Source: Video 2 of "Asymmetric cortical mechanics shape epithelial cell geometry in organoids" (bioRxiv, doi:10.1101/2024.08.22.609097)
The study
The authors grow MDCK cysts (a single layer of epithelial cells around a fluid-filled lumen) in Matrigel, measure actin and myosin in the cell cortex, and use the measurements to calibrate a physical model of cell shape.

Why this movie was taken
It gives examples of FRAP (fluorescence recovery after photobleaching), used to probe actin turnover. Live, 5-day-old cysts of MDCK cells stably expressing actin-GFP (grey; brighter means more labelled actin) were imaged by spinning-disk confocal at 37°C. Three panels, left to right, are labelled Apical, Basal and Lateral: the cortex targeted in each. The apical side faces the lumen, the basal side faces the Matrigel, and lateral sides adjoin neighbouring cells. A circular region 2 µm across was bleached with a 488 nm laser. The methods give images every 0.5 s for 75 s, then every 5 s for 200 s, so playback may not be at constant speed. Clock in mm:ss, 00:00 to 04:25; whether the first frame precedes bleaching is not stated. Scale bars 5 µm.

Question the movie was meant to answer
How does the actin-GFP signal in the bleached region behave over time at each of the three cortices?

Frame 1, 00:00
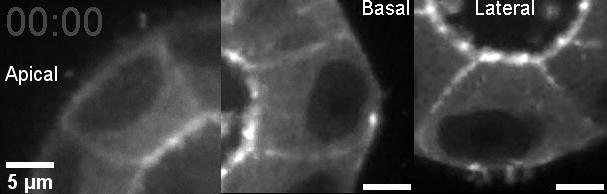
These MDCK cells form a closed, polarised monolayer. Each cell has an apical cortex facing the lumen, lateral cortices pressed against its neighbours, and a basal cortex against the Matrigel. Actin-GFP joins both the diffusing monomer pool and the filaments, so the cytoplasm glows diffusely, the cortex stands out above it and the nucleus is comparatively dark.

Labelled actin is most concentrated at the apical side in all three cysts. In the basal and lateral examples it forms dense clumps along the lumen, probably microvilli and junction-associated actin, while the lateral cortices are thinner and fainter. The basal cortex is mostly weak, apart from one bright focus in the basal example and short projections into the matrix in the lateral one, perhaps small protrusions.

In other cells, cortical filaments turn over within seconds to minutes by polymerisation, severing and depolymerisation. Bleaching destroys fluorescence without removing the actin, so any return of signal will report unbleached actin arriving, first by diffusion of monomer and then by filament renewal. Signal that stays missing would indicate stable filaments.

No clear 2 µm gap interrupts any targeted cortex, and the lateral contact runs continuously from its apical corner, so this is probably the pre-bleach steady state.

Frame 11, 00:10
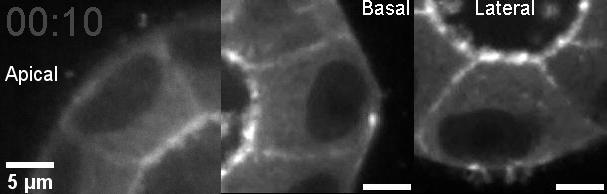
The actin cortex holds a steady state over these ten seconds. No new local gap opens in the apical, basal or lateral cortex, and none fills in, so there is no recovery to read yet. This fits the earlier view that the sequence starts before bleaching, though a shallow or very quickly refilled bleach spot would be hard to see.

Persistent structure does not mean static filaments. The apical clumps, the bright basal focus and the lateral contacts keep their places and roughly their brightness, while individual filaments within them are probably being replaced at matched rates of assembly and disassembly. Only a bleached mark can expose that exchange. The basal projections also persist, changing only slightly in outline, and faint cytoplasmic specks in the lateral example shift, possibly small actin patches on vesicles.

The apical clumps look slightly more even in the apical example, but that change is too small to separate from focus or flicker.

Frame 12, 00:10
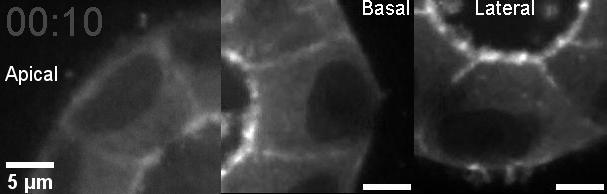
The laser has now bleached all three cortices within a single clock reading, which confirms that the earlier frames were pre-bleach. The apical cortex is interrupted along the lumen, the basal cortex beside the nucleus loses its bright focus, and one lateral contact ends abruptly as a short stub below its apical corner. The cells keep their outlines, so the actin is almost certainly still in place and bearing load, only dark.

The sharp end of the lateral stub suggests that filament-bound actin has hardly moved. The surrounding cytoplasm also dims, most clearly in the lateral example, where the cells on both sides of the contact and the nucleus darken. The lateral gap looks longer than the nominal 2 µm. Freely diffusing actin-GFP probably crossed the beam and spread out during the pulse, and light outside the nominal spot may add to the loss. Some early recovery could therefore be monomer re-equilibrating, before filament turnover restores the cortex.

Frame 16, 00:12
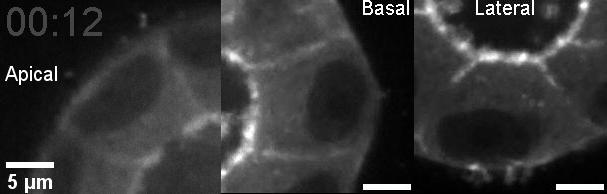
Unbleached actin-GFP is now spreading back through the cytoplasm, while the bleached filaments have yet to be replaced in the lateral and apical cortices. In the lateral example, the dark patch below the stub evens out mostly within the first second, until cytoplasm on both sides of the missing contact looks uniform and the nuclear edge is clear again. Yet the stub still ends just as abruptly, with no visible contact line beyond it. The apical cortex also remains interrupted along the lumen.

This split is what two actin pools would produce: small, mobile actin mixes over a few micrometres in about a second, whereas filament-bound actin must wait for disassembly and new polymerisation.

In the basal example, a faint rim returns between nucleus and matrix, without the lost bright focus. The cytoplasm there is so thin that this is probably mainly diffusible actin, though early cortical incorporation cannot be excluded. It should not yet be read as faster basal turnover.

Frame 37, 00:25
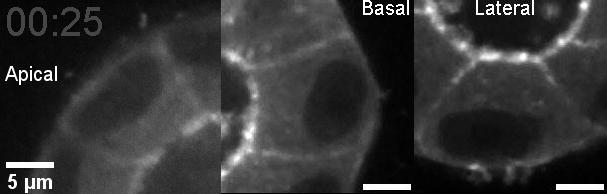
The lateral cortex is now replacing bleached actin. Over about 13 seconds a faint line re-forms beyond the formerly abrupt stub and runs down between the neighbours toward the nuclear level, becoming visible from about 00:18. It remains much dimmer than the stub, with roughly a third to two fifths of the contact's pre-bleach contrast over cytoplasm. Because the cytoplasm had already evened out, this contrast probably reports new actin-GFP joining cortical filaments as bleached subunits leave, not diffusion alone. The line appears along the contact without the bright stub advancing, which favours local assembly over sliding of the existing cortex.

The basal cortex is also gaining actin. The rim beside the nucleus brightens by nearly half over the interval, most clearly at the stretch facing the lost focus, although no compact focus has returned.

The apical cortex lags: signal in the gap rises to about cytoplasmic level and the lumen edge becomes clearer, but the dense band still ends abruptly on either side. Different starting densities and brightness prevent ranking turnover rates by eye; incomplete recovery at 25 seconds could be slow exchange or a stable fraction.

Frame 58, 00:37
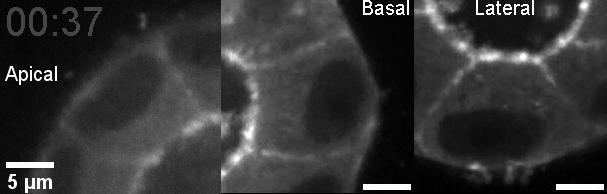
Actin exchange continues in all three cortices, and the basal cortex shows it most plainly. An elongated actin-rich streak emerges along the matrix-facing edge beside the nucleus and is distinct by 00:37, within about half a micrometre of where the bright focus was bleached. It is broader and less than half as bright as that focus. Labelled actin is therefore being rebuilt at or near the same site, which suggests that whatever organised actin there survived the bleach.

The lateral contact also keeps filling. Its re-formed line becomes steadier and more beaded, reaching about half its pre-bleach contrast over cytoplasm, while the bright stub still ends near the same place.

The apical cortex is slowest to show structure. The bleached stretch gains only a faint rim along the lumen, most discernible by 00:37. The dense bands on either side do not visibly close in, so the rim probably reflects local incorporation of unbleached actin rather than inward flow of old cortex.

Cytoplasmic signal in the bleached cells is nearly level through this interval, so these gains are not simply the mobile pool still refilling. A stable actin fraction still cannot be separated from slow turnover.

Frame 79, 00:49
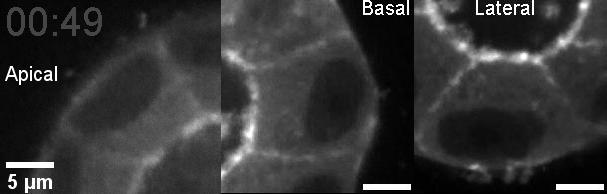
The apical cortex is slowly rebuilding with unbleached actin. Over these 12 seconds the faint rim along the lumen strengthens a little and begins to link the dense bands on either side, though it is still far dimmer than its flanks. The bands keep their positions, which again favours subunit exchange and new polymerisation within the bleached stretch over inward sliding of old cortex. The gradual rise fits filament renewal rather than diffusion, since the cytoplasm had refilled much earlier.

The other two cortices gain as well. The lateral contact strengthens beyond its stub, chiefly toward the nuclear end, and reaches about two thirds of its pre-bleach contrast over cytoplasm. In the same cell the opposite, unbleached contact softens slightly, so a focus change that sharpened the whole cell does not explain the gain, though a tilt could contribute. The basal streak beside the nucleus brightens a little further without becoming as compact as the original focus.

Exchange is thus still adding labelled actin about 40 seconds after the bleach. The remaining deficit is largest at the apical cortex, where slow renewal and a stable filament fraction both remain possible.

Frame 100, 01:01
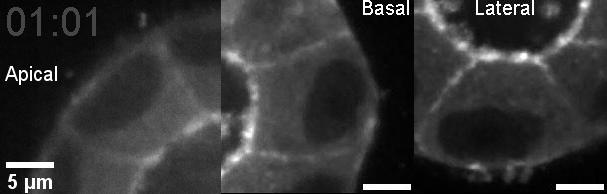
The apical cortex continues to rebuild while recovery at the other two slows. In the apical example the rim along the lumen becomes a continuous but dim link, with about a fifth to a quarter of its pre-bleach contrast over cytoplasm. The dense band on one side looks slightly weaker by 01:01, so part of the narrowing difference is change in the flank, but the rim itself also gains while the cytoplasm stays level. That favours slow filament renewal.

The basal streak brightens a little more near the site of the bleached focus. The bleached lateral contact gains slightly at its nuclear end and now runs as a continuous, beaded line, dimmer than its stub.

Unbleached cortex changes too. In the lateral example the opposite contact dims and its distal part becomes indistinct, while small bright cytoplasmic specks that were visible earlier disappear. These changes probably reflect a slight tilt or focus shift of that cell as well as remodelling, and they warn that not all structural gain on the bleached side need be exchange. About 50 seconds after bleaching, the remaining deficit could still reflect slow renewal or a stable filament fraction.

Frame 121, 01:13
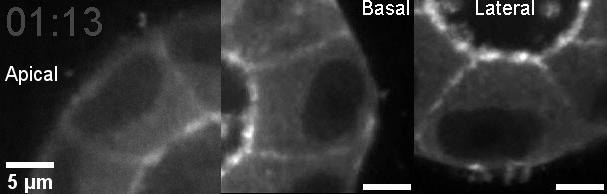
The apical cortex keeps gaining labelled actin slowly. By 01:13 the rim along the lumen joins its flanking bands more evenly, with no band visibly sliding inward, so filament renewal within the bleached stretch remains the likeliest cause. The cytoplasm of this cell holds nearly level, so the rim is brightening rather than merely standing out from a fading background. It still has only about a quarter of its pre-bleach contrast.

The basal streak brightens slightly and stays near the bleached site. The lateral contact is close to level: its beaded line now has about four fifths of its pre-bleach contrast over cytoplasm, with any further gain within flicker. Because the cell also lost mobile label in the bleach, that may be close to the recovery available there.

The unbleached contact opposite continues to soften below its apical corner. Labelled actin at the two sides of one cell is therefore moving in opposite directions, which fits a slow tilt, local remodelling, or both. About a minute after bleaching, the missing apical signal could be a long-lived filament fraction or slow renewal.

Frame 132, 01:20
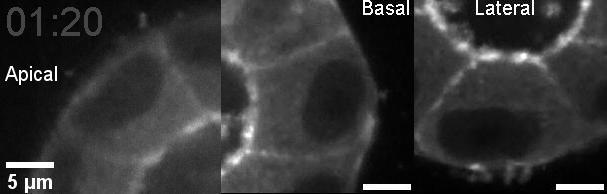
The cortices show little net change over these seven seconds, about 70 seconds after bleaching, so whatever exchange continues is mostly too slow to see over such a short interval. The apical rim still bridges its flanking bands along the lumen without clearly strengthening, and the cytoplasm of that cell stays level. The bleached lateral contact holds as a continuous, beaded line, while its unbleached opposite remains soft below the apical corner.

The basal cortex is the possible exception: its actin-rich streak beside the nucleus looks marginally longer and fuller by 01:20, in keeping with the slow gain of the previous half minute.

The matrix-facing cortex of the apical example keeps its brighter patch with only flicker in sharpness, so that actin-rich patch outlasts these seconds even if its filaments are probably exchanging. Slow renewal and a stable fraction remain indistinguishable.

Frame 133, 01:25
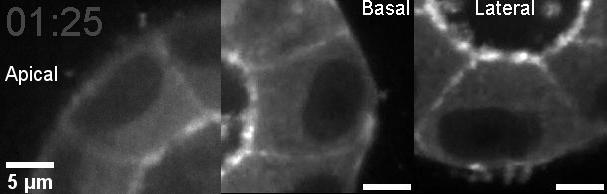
All three cells brighten together across this five-second gap, by about 3 to 6 per cent, in bleached and unbleached cortex and in the cytoplasm alike. A gain shared that widely is not filament turnover in the bleached spots. It coincides with the change to sparser imaging, so the likeliest cause is that GFP driven into a temporary dark state by frequent exposure has returned to its bright state; reversible switching of this kind is a known source of false recovery in FRAP [PMC4169462]. A small part of the first seconds' apparent recovery could have had the same origin.

Apart from that step the actin structures are unchanged. The apical rim still bridges its flanking bands as a dimmer stretch, the lateral contact remains a continuous beaded line, and the basal streak keeps its place beside the nucleus. The unbleached lumen-facing clumps of the basal example also keep their arrangement, so these actin-rich structures, probably microvilli and junctional actin, outlast the interval even if subunits exchange within them. Slow turnover and a stable fraction remain unresolved.

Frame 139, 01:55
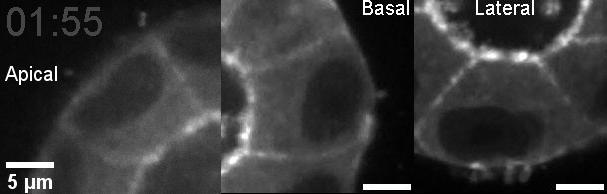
The bleached cortices are close to level over these 30 seconds. The apical rim runs continuously along the lumen but gains little beyond a small shared brightening of the cytoplasm. It still has only about a quarter of its pre-bleach contrast, so a dim stretch remains obvious between the dense bands. The flanking bands do not slide together. The lateral and matrix-facing edges of this cell sharpen, so a small focus change probably accounts for part of the clearer outline.

The bleached lateral contact becomes crisper and more beaded without getting brighter overall. The unbleached contact opposite sharpens too, and a faint bead appears well below its short apical stub, so these changes fit focus, tilt or remodelling better than exchange.

The basal streak keeps its brightness and is slightly more compact. It shifts a little toward the nucleus as the cell edge moves inward by about 0.2 µm. In the same cell one lateral contact looks crisper near its apical corner while the opposite one softens, again suggesting redistribution or a slight tilt. Sparser imaging has not revealed rapid hidden recovery, but a stable fraction remains unproven.

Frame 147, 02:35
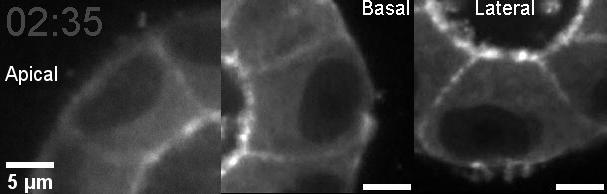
The apical cortex resumes visible recovery. Between 01:55 and 02:35 the dim stretch along the lumen thickens and brightens from both ends, reaching more than a third of its pre-bleach contrast over cytoplasm. One flanking band brightens as well, so focus or a general increase in apical actin may contribute, but the gain inside the gap is proportionally larger. Slow filament renewal, still going on more than two minutes after the bleach, is the likeliest main cause.

The bleached lateral contact stays continuous and gains nothing. It is the opposite, unbleached contact that changes: the faint stretch between its apical stub and the dim distal bead fills in, so that this contact now runs as a line toward the nuclear level. No bleached filaments are being replaced there, so this must be new actin at the contact, tilt of the cell, or both.

At the basal cortex the elongated streak beside the nucleus becomes a more compact focus and bulges slightly toward the matrix, while the fine projection nearby dims. This is probably local assembly or a small protrusion, perhaps with some tilt. It changes the cortex's shape as well as its brightness, so it is not simple FRAP recovery.

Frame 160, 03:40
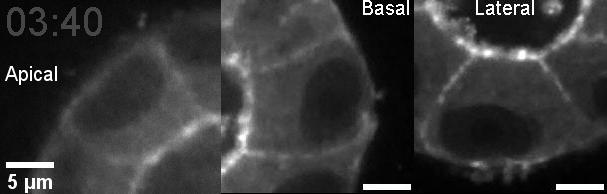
The apical cortex continues to refill, most of it by about 03:05, and then changes little. The formerly bleached stretch reaches about half its pre-bleach contrast over cytoplasm and the band along the lumen looks continuous. The brightest flank softens slightly in the same minute, so the band becomes even both because the gap gains actin and because its flank loses some. Slow filament renewal still fits, with redistribution of flanking actin or focus as possible contributors.

In the lateral example, both contacts bordering the cell look sharp and similarly distinct by 03:40. The bleached contact has hardly gained, whereas the unbleached one is clearer and longer than before, so the likeness comes mainly from the unbleached side and from shared sharpening through focus or tilt.

The basal focus that bulged toward the matrix gradually dims and spreads into a small pointed outline. Actin there is probably disassembling or moving as a small protrusion remodels. The matrix-facing projections in the lateral example also become rounder and less finger-like. Local remodelling of this kind can distort a fixed-spot FRAP curve, so a stable fraction still cannot be judged by eye.

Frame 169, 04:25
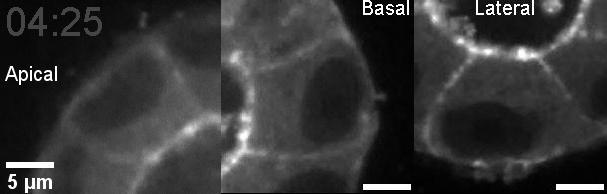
The apical cortex has reached an apparent plateau at about half its pre-bleach contrast, with no further gain in the once-bleached stretch while the cytoplasm stays level. Either the rest of its filaments exchange very slowly, or labelled actin now enters and leaves at matched rates in a band rebuilt at lower density.

In the lateral example the bleached contact stays continuous from its apical corner to its dim distal bead and looks, if anything, slightly fainter by 04:25. The cell's outer lateral edge beside the nucleus brightens instead, and the nucleus reaches a little farther toward the lumen. The cell is probably tilting or reshaping, so this small fall need not be actin loss.

The basal focus keeps dimming to a small remnant, and the pointed outline around it becomes broader and rounder. The edge does not draw back, so labelled actin is disassembling or dispersing without visible retraction of the bulge, though focus could contribute.

Over the whole movie, cytoplasmic actin refilled within seconds, while cortical structure returned over tens of seconds to minutes, as expected if filament turnover limits recovery. Ranking the three cortices, or assigning the remaining deficit to stable filaments, would need fading-corrected intensity curves from many cells.

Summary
The MDCK cells hold their shape with an actin cortex that persists while its subunits exchange, densest at the lumen (00:00). All three cortices are bleached at 00:10. Cytoplasmic actin refills mostly within a second or two, as expected of mobile monomer, although reversible GFP dark states may add to this fast phase [PMC4169462]. Cortical actin returns over tens of seconds to minutes without flanking cortex visibly sliding in, so filament turnover is the likely route.

The three examples recover differently. The lateral contact is faint at 00:25 and largely restored by 01:01. At the basal cortex a dim, elongated streak replaces the bleached focus near its original site by 00:37, brightens to about 01:25, becomes compact and bulges at 02:35, then dims by 04:25. The apical gap is obvious at 00:25, bridged by a dim rim around 00:49–01:01, still clearly dim at 01:55, and fills further until about 03:05. All three cells brighten together by 3–6 per cent when imaging becomes sparser at 01:25, which is not turnover.

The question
The movie answers this for one example per cortex. Actin-GFP signal drops at each cortex and then returns, quickly in the cytoplasm and slowly in the cortex. Measured as contrast over nearby cytoplasm, the lateral contact regains about two fifths of its pre-bleach value by 00:25 and about four fifths by 01:13, then levels off. The apical cortex regains about a quarter by 01:20 and about half by 03:05, then stays there. The basal signal rises steadily but never matches the bright focus: its peak reaches about half to three fifths of the original at 02:35 and then falls. In these examples the apical cortex is therefore the slowest and least complete of the two that can be read as simple recovery, while the basal curve mixes recovery with remodelling.

One cell each, uneven starting brightness, mobile label lost in the bleach, tilt and focus changes prevent ranking rates or measuring a stable fraction. That needs corrected curves from many cells.

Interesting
The matrix-facing projections in the lateral example persist for over four minutes but become blunter by 04:25. They could be protrusions probing or anchoring to Matrigel. Their presence is clear and their role a guess; imaging integrins with actin, or inhibiting Arp2/3 or formins, would test it.

The unbleached lateral contact in that cell dims between about 00:25 and 01:13, gains a distal bead by 01:55 and fills in by 02:35, ending longer than at 00:00. The upper edge of the nucleus meanwhile rises toward the lumen by roughly 0.7 µm. The cell may be reshaping and building lateral actin, or tilting through the focal plane. The change is clear and its cause is not; z-stacks with membrane and nuclear markers would separate these.

Lumen-facing actin in the lateral example rearranges, with clumps spreading into the lumen beside the apical band by 04:25. This could be microvillar remodelling or apical membrane tilting into view. I have low to moderate confidence; three-dimensional imaging with ezrin and a membrane marker would help.

